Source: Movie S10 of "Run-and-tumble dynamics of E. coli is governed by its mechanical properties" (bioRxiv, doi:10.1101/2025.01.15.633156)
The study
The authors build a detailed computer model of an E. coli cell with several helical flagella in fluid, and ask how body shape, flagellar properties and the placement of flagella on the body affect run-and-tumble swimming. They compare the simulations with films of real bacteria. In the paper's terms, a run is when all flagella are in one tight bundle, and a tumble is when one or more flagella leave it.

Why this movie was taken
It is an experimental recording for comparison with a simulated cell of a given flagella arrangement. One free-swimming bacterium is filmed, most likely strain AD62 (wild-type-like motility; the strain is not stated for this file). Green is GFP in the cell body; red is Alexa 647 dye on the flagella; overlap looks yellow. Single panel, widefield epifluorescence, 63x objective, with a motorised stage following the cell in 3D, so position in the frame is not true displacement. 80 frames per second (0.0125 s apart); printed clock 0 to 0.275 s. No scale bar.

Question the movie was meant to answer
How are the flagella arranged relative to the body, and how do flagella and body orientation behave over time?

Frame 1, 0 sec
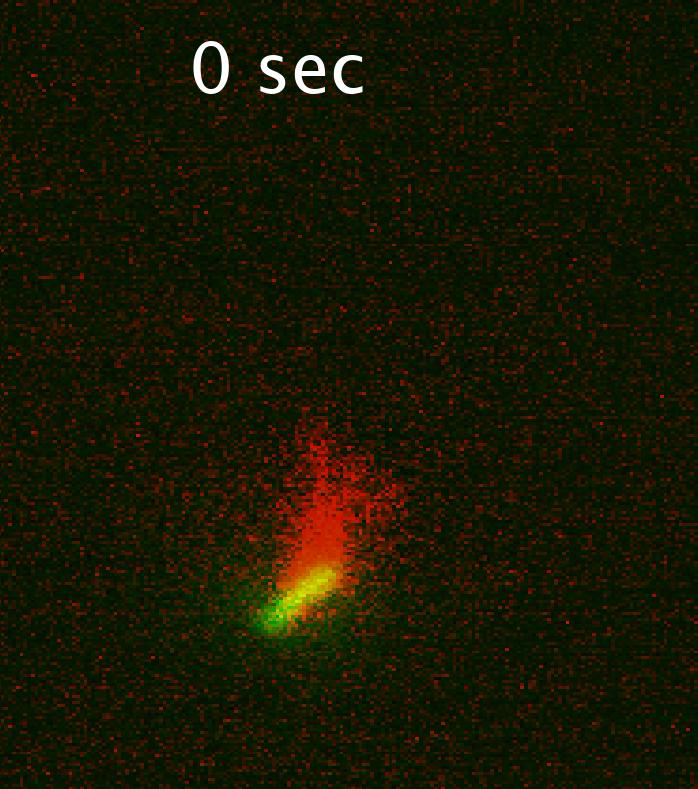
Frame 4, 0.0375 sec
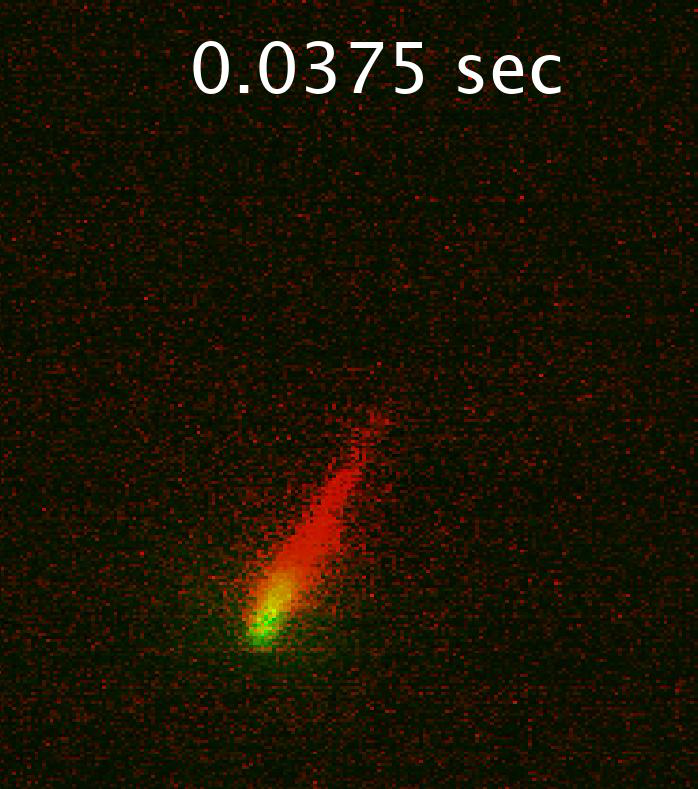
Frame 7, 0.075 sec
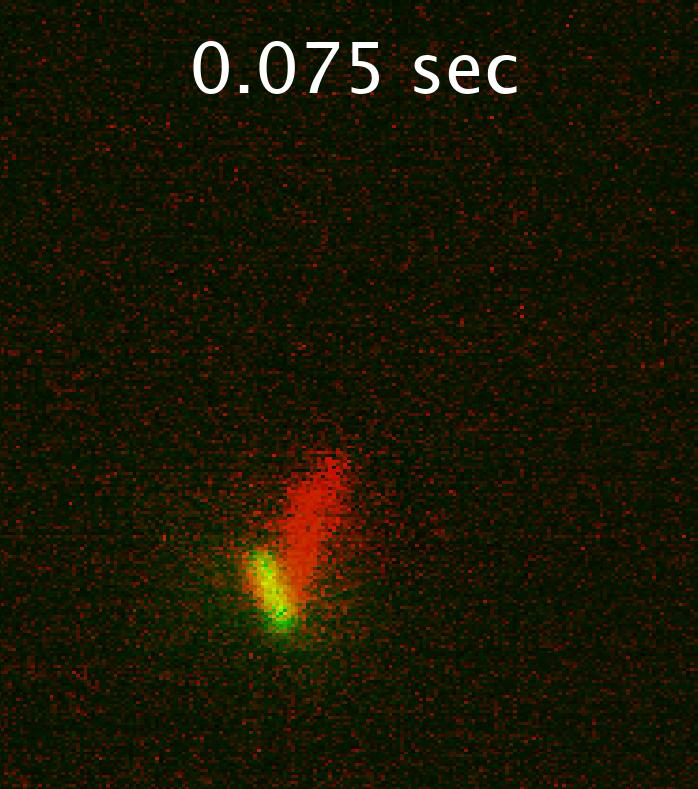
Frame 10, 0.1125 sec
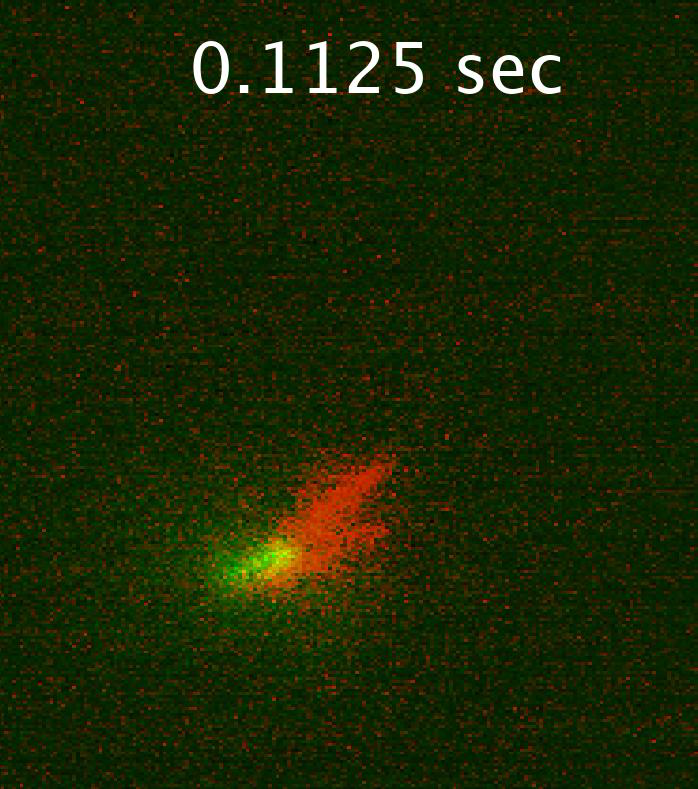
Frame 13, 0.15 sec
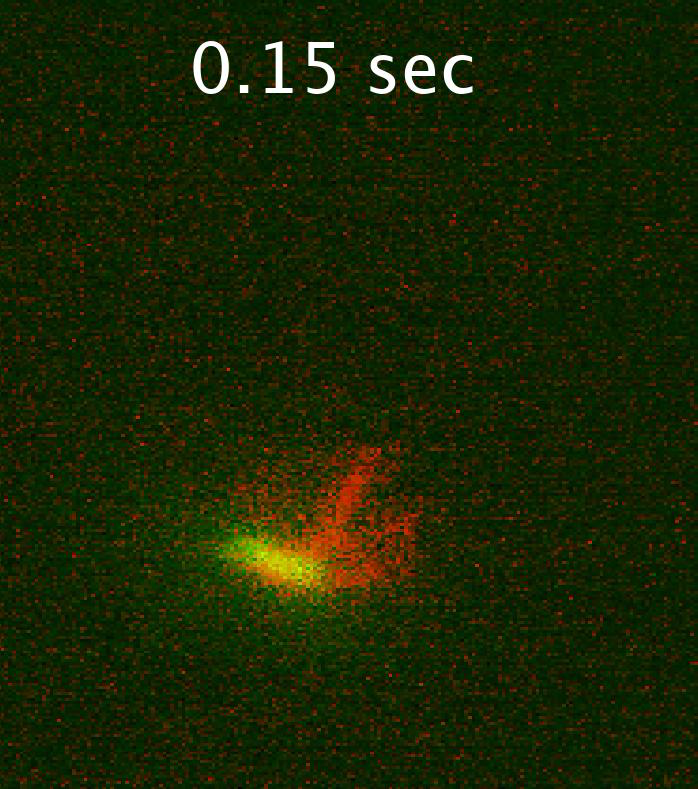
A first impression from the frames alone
The dye-poor pole switches ends twice, which argues against all flagella attaching near one pole. Seen: one pole lacks Alexa 647 overlap through frame 7. From about frames 8 to 12 the other pole is dye-poor. By frames 14-15 the first pole is dye-poor again. The rod stays visibly elongated and turns roughly 25-30° per interval around each switch, so its two ends can be followed. The pole facing away from the main flagella tends to be the dye-poor one, and the switches occur when body and flagella are at a steep angle. Inference: if every filament were rooted near one pole, that pole should keep some dye even when the other end faces the bundle. Instead, each pole is dye-poor in turn. Attachments spread along the mid-body or flank, with filaments folding over whichever half faces the bundle, fit better. This goes further than the summary, which left a one-end arrangement open. Defocus of the tilted far pole, notably in frames 10-12, is the main rival explanation.

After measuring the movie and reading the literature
Flagella bundle faces each body end in turn
In one tumbling E. coli (1 cell, 1 tumble) that the paper shows as having flagella mainly near one end, the stained flagella overlap first one end of the body, then the other, then the first again; attachment along the body is a likely but untested reason.

An E. coli cell pushes itself with a bundle of flagella rooted around its body. In Movie S10 one cell swims and tumbles once. The paper says its flagella lie mainly near one end. Two tests of that cannot be reported: motors were not labelled, and the two-reverted simulation S12 was not opened. So the switch is seen; its cause is inferred.

I followed the two ends of the rod. It turns at most 39 degrees per frame through frame 16 and stays long in projection to frame 15. Red dye overlaps end A in 7 of 7 frames (1-7), end B in 5 of 5 (9-13), and end A in 2 of 2 (15-16); frames 8 and 14 are crossings. GFP is nearly even (within 0.07), so defocus is not the cause. The bundle-facing end is richer in 14 of 16 frames in S10, 62 of 62 in S1 and 113 of 116 in S11, with bundles in four quadrants, which excludes a fixed colour shift. The exceptions in S10 (8 and 15) are next to crossings.

The body swings about 150 degrees beneath a bundle that keeps its direction. The red beside the body slides from one half to the other and is centred near mid-body at steep angles. A swing with a dye switch is also seen in S1 and S11, one cell each; their return switches are less clean, and S11 is labelled random by the paper.

Does this rule out a one-end tuft? Not fully. I blurred the authors' simulations and measured them likewise. Random S9 switches strongly (-0.87). One-end S8 does not, but its body never turns far enough to test the point. S15, treated as one-end, is the useful test: its flagellated pole turns beyond 90 degrees from the bundle, and dye asymmetry falls to -0.17 (or -0.35 with less blur), with -0.04 and -0.11 at 164-173 degrees. Between 118 and 150 degrees its root pole keeps dye. S10 holds -0.24 to -0.51 over five frames, more like the random model. I put spread or mid-body roots in this cell at about 0.6.

The paper prints frames 4 and 12 together in Fig. 9a as a one-end cell. By tracking, opposite ends face the bundle in the two pictures, which is not mentioned; the published version keeps the statement.

The biology is ordinary: side-attached flagella are textbook, and PMC7326100 filmed filaments rolling from end to end in jammed cells. What is left as new is a measured case in a free tumble and a question about one figure example. Motor labels, or a matched render of S12, would settle it.

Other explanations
1. One-end (perhaps sub-polar) attachment with filaments folded back. For: in S15 the flagellated pole turns past 90 deg from the bundle, so facing alone is no refutation; weak negatives as listed above; a folded cell in Fig. 10b; "primarily" in the caption allows a few flagella elsewhere. Against: at 118-150 deg S15's root pole keeps dye (+0.11 to +0.46 at blur 0.5), whereas S10 shows -0.24 to -0.51 at 117-179 deg. S12 untested. About 0.3.
2. Defocus of the tilted pole: real in frames 9-13, but GFP differs by at most about 12% while red differs 1.6- to 3-fold. Below 0.05 as full cause.
3. Fixed channel offset, degenerate with bundle direction in S10 alone. Against: the bundle-facing pole is richer in 62 of 62 frames in S1 and 113 of 116 in S11, with bundles in four quadrants. Below 0.03.
4. Pole identity swapped between frames: needs about 150 deg in 12.5 ms, twice, on an otherwise smooth curve; the small GFP tilt sign persists over frames 9-18. About 0.05; exposure time unknown.

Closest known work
Nearest: PMC7326100 (opened): labelled E. coli delta-cheY; filaments roll from one end of the body to the other, or to the side, and re-bundle at the former head. Same: bundle moves between ends of one body. Left as new: two switches in about 0.1 s in a free tumble, with dye measured per pole; and the mismatch with this paper's own figure example.
PMC7522084 (opened in part): W3110 reverses 180 deg without body reorientation, citing Turner et al. Differs: cells stuck or confined.
PMC8291660 (opened in part): tumble model assuming filaments spread uniformly, hooks allowing sliding. Differs: no pole images.
PMC12173490 (opened in part): published version of the source.
PMC7940165 (not opened, search abstract only): flagellar arrangement and bundle formation, simulation.
Side attachment of flagella in E. coli is textbook knowledge.

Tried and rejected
GFP asymmetry as a defocus control: too small to explain the effect. Constant channel offset: rejected with S1, S11 and near end-on frames 22-23. Facing angle alone as proof of spread roots: rejected, because S15 also exceeds 90 deg. S8 tests little: its angle stays at or below 72 deg after cleaning and its correlation is only 0.10-0.25. S9 frames 41-57 have imperfect segmentation, checked by eye. First simulation render left a body outline in the filament mask, removed; a check returned nothing and was rerun. Not run: S12 render, S13, S14, S16, raw two-channel data, motor labels.

